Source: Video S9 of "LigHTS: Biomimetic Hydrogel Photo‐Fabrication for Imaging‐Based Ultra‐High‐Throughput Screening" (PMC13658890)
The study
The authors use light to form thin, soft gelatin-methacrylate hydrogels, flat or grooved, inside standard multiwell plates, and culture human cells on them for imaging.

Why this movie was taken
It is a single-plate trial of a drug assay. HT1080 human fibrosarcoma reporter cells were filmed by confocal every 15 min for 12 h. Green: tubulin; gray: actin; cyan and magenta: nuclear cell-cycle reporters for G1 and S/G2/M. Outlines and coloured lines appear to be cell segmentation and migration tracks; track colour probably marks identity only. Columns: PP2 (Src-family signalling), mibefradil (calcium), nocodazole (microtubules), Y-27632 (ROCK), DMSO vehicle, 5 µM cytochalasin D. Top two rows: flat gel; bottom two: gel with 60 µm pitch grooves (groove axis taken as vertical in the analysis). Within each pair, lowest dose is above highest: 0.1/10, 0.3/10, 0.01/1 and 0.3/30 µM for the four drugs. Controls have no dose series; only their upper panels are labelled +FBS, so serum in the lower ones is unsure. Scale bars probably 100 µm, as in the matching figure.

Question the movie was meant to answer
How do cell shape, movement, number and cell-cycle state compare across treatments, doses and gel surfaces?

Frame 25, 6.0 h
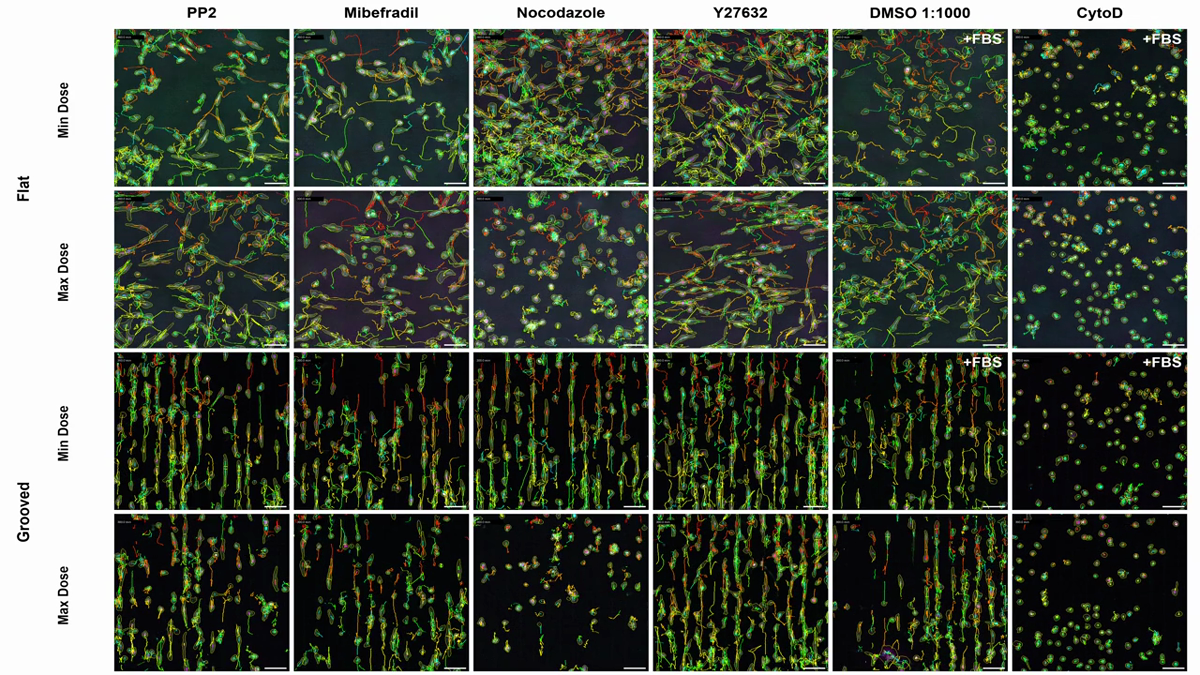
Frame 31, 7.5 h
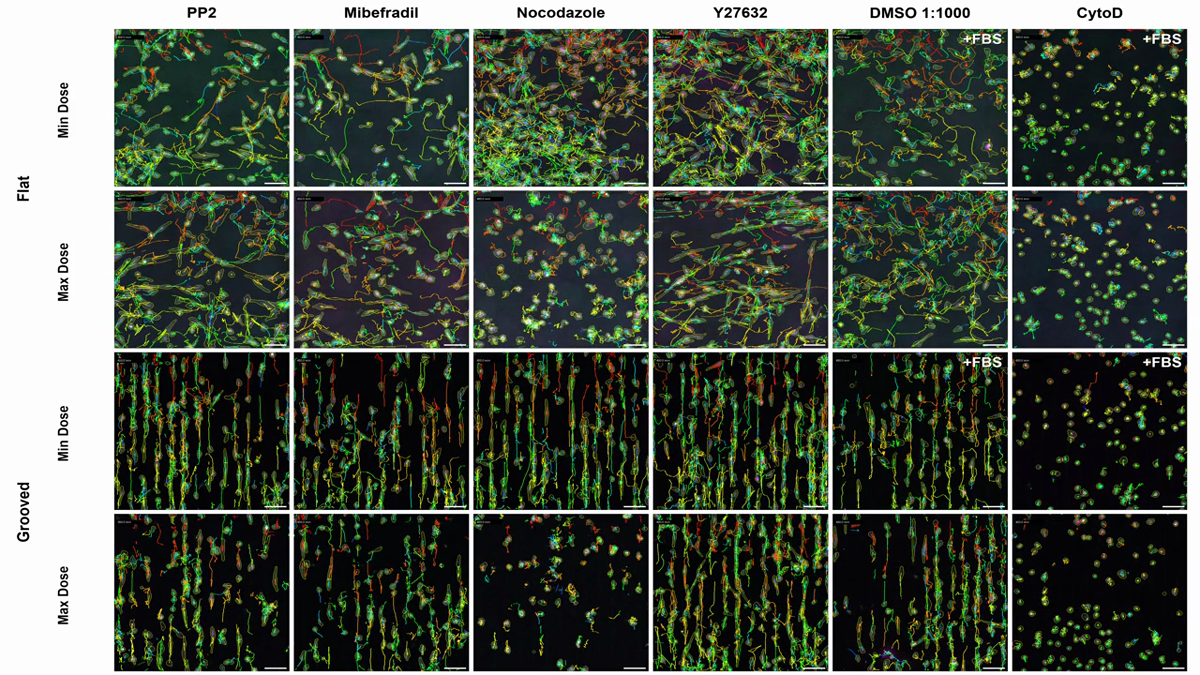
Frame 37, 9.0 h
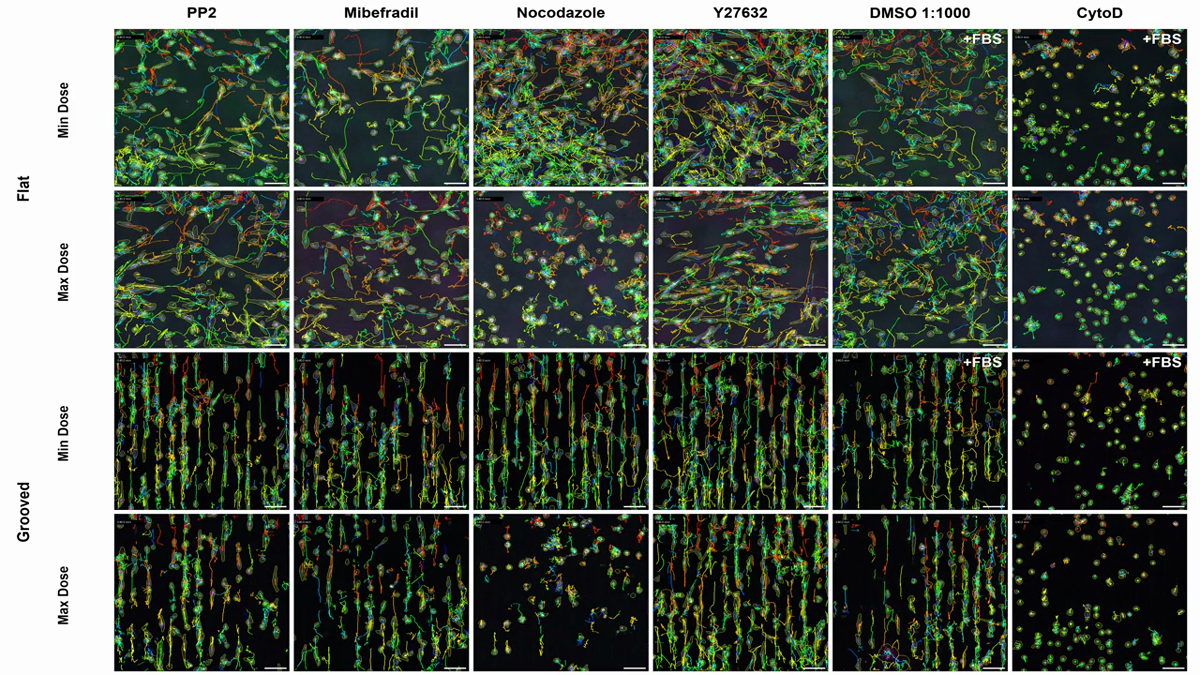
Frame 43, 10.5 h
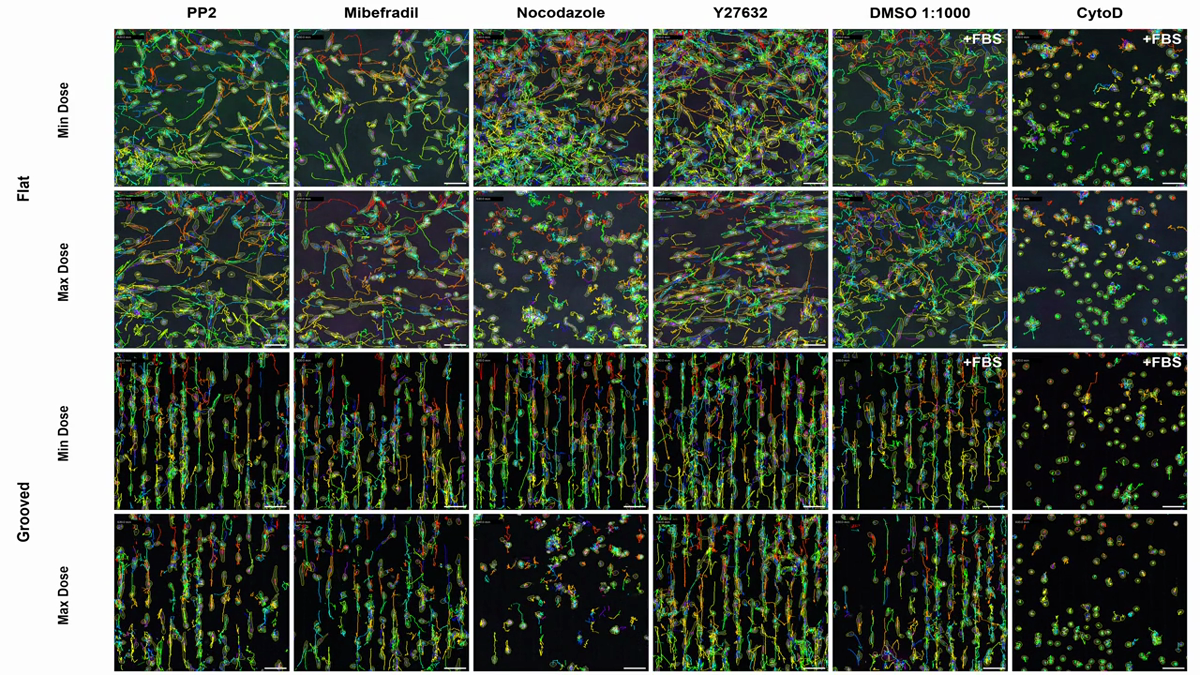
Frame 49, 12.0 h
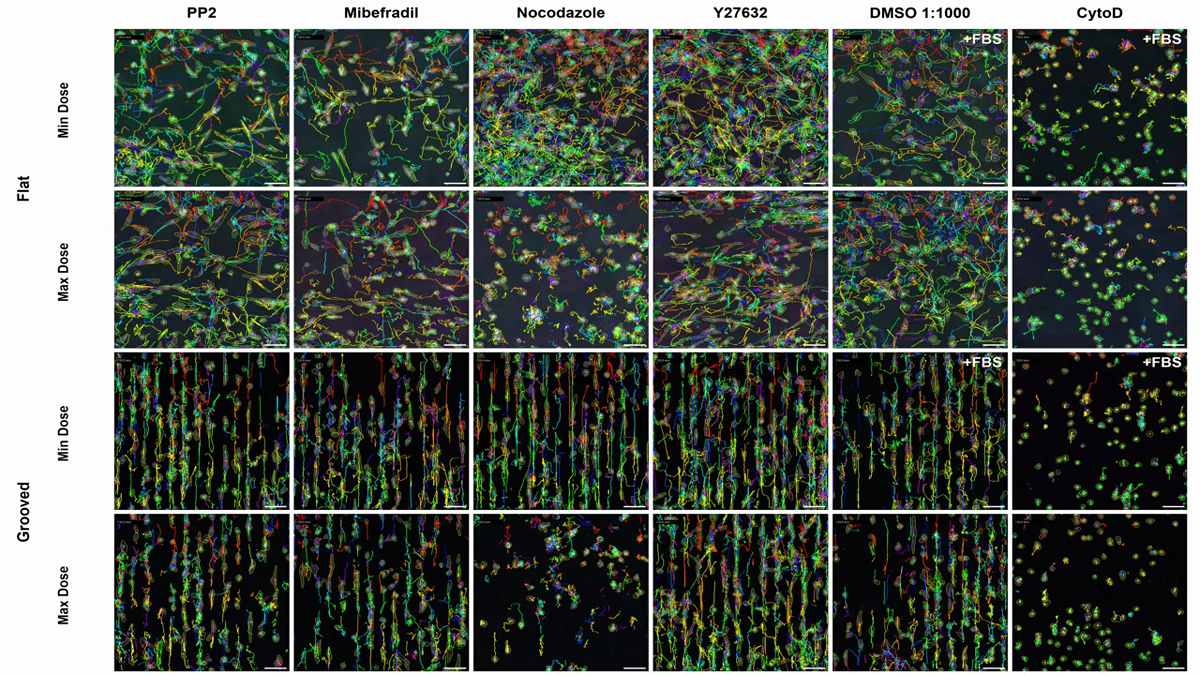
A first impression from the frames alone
An open group of microtubule-depleted cells draws into one compact rosette within about an hour and stays closed. Frames: before 9 h the neighbours form an open, irregular arc with short crooked tracks. By about 9.2-10.2 h they have become one bright, rounded mass roughly 100 µm across, and it persists to 12 h. The change is abrupt in a well where little else changes. Established: HT1080 are mesenchymal-like cells that usually separate after contact, and microtubule loss can raise RhoA-driven contractility. Inference: raised contractility plus cell-cell adhesion may have pulled the group together, much as a small aggregate minimises its surface. Poor escape alone would predict slow accumulation rather than a quick rounding-up. Failed divisions, a dying cell at the core or a patch peeling from the gel remain possible.

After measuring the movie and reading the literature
Rounded cancer cells slowly gather into a clump
In one film of cancer cells with blocked microtubules, one loose group on a soft gel ends as a compact clump about 100 µm wide, but it assembles in steps over most of the 12 hours, and smaller clumps of the same kind form when actin is disrupted instead.

What is untested comes first: no cadherin block, no nocodazole plus Y-27632 well, no viability stain, no nuclear count and no replicate well is available, so the cause stays open. The finding is one event in one well.

Under high-dose nocodazole on flat gel, HT1080 cells are round and barely travel. Left of centre, low in the well, a compact clump about 100 µm across is present from about 10 h to 12 h, as reported. Drift and repeated frames do not create it, and it survives in a channel where drawn tracks go dark.

The proposed tempo is wrong. Touching twos and threes exist at 0 h. The share of local cell signal near the final centre climbs from 0.11 at 0 h to 0.44 at 3.75 h and 0.64 at 5.5 h, wavers, then reaches 0.74 by 10.5 h. The rise near 5 h is larger than the one at 9.5-10.5 h. What happens then is a merger: an upper chain joins a lower arc, two masks of 256 and 100 pixels becoming one of 345 by 10.0 h, followed by a modest tightening. The first reader said poor escape would predict slow accumulation; that is what is seen.

The proposed mechanism is not specific. In flat cytochalasin D, clumps form in 2 of 2 panels, clearly at 3 of 5 flagged sites; in the lower panel an open zigzag closes between about 4.5 and 7.5 h. Actin disruption should weaken an actomyosin pull, so raised contractility after microtubule loss is not needed for this shape. It is not excluded: those cells begin spread and retract, and contractile foci may remain. Small groups also merge in grooved nocodazole.

Against my reading, this clump has the largest index gain of the flat panels, it tightens, and only 1 of 3 sites viewed in its well is a clear rosette. The index also flags passing cells under mibefradil, so absence from DMSO is weak evidence. I put slow sticking and merging of rounded cells at about 0.65.

The paper reports rounding and suppressed movement, not clumping. Figure S12 is the plate layout; Figure 7 images could not be opened and may show the clump unremarked. Nearest opened work: glioma cells sticking, merging and compacting on a soft gel. In mammary spheroids nocodazole mostly slowed aggregation and cytochalasin D strongly reduced it; the latter sits awkwardly with the tight clumps here. S5 and S7 have no drug and cannot test the claim. A real clump, an over-read event, modest interest.

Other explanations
1) Microtubule loss raises RhoA contractility, which purse-strings the group (about 0.2). For: nocodazole is known to raise contractility (abstracts); late tightening; largest index gain. Against: hours-long assembly; similar closure in cytochalasin D. Not excluded: CytoD can leave contractile foci, and its cells begin spread and retract, so the same shape may have another route.
2) Dying or blebbing cells, or failed divisions swelling the group (about 0.1). For: blebby and worm-shaped cells nearby; local signal up about 20%. Against: tracks show pre-existing neighbours converging. Viability unmeasured.
3) Gel peeling, focus or drift (about 0.03). Against: no panel shift, isolated neighbours stay put. Local peeling not directly testable.
4) Overlay or segmentation artefact (about 0.02 for the clump; larger for its brightness). Against: it persists in the lowest colour channel, where tracks go dark.

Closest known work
PMC7001941 (opened by passages), nearest: glioma cells on a PEG-based hydrogel wander, stick almost irreversibly, form aggregates that move as a whole, and in the F98 line compact. Same: gradual encounter, sticking, merging on a soft gel. Different: cell type, no cytoskeletal drug. Left as new: only that HT1080 cells under nocodazole or CytoD on GelMA can do likewise.
PMC6361217 (opened by passages): in three mammary lines forming spheroids, cytochalasin D strongly reduced aggregation (loose clusters) and nocodazole mostly slowed it. Same: aggregation can proceed without microtubules. Different: non-adhesive 3D assay. It speaks against nocodazole as a trigger, and also against my expectation that CytoD cells aggregate tightly.
PMC4355409 (opened by passages): cytochalasin D raises E-cadherin in HT-1080 only after 10-12 h, mostly at higher doses; too late to explain CytoD clumps closing by 6-7.5 h.
PMC10008632 (abstract only): contractility turns smooth muscle sheets into 3D clusters.
PMC7399486, PMC4272306 (abstracts only): microtubule loss raises RhoA contractility; no clumping described there.

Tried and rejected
First scan of all 24 panels used a high signal threshold and missed the visible CytoD clump. With a lower threshold the flat-panel scan found it (0.53 to 0.76) and flagged 11 sites: nocodazole high dose 4, CytoD 5 (4 upper, 1 lower), mibefradil 4 rows of which 3 low and 1 high dose were flagged, for 13 in total; none in DMSO, PP2 or Y-27632. I viewed 10 of these 13: both mibefradil sites viewed are passing or newly arrived cells, so the index is not specific; 3 of 5 CytoD sites are clear clumps; in nocodazole, 1 of 3 is a clear rosette and 1 a small clump. The DMSO negative is weak: cells are elongated, tracks dense, and no clump was planted there as a positive control. S5 scan flagged many single cells under thick overlays and was discarded. Grooved-nocodazole index was confounded by shifting groups (Rg rose to about 56 µm at 4 h before falling to about 36 µm); that repeat rests on images. Masks before 8 h were fragmented.

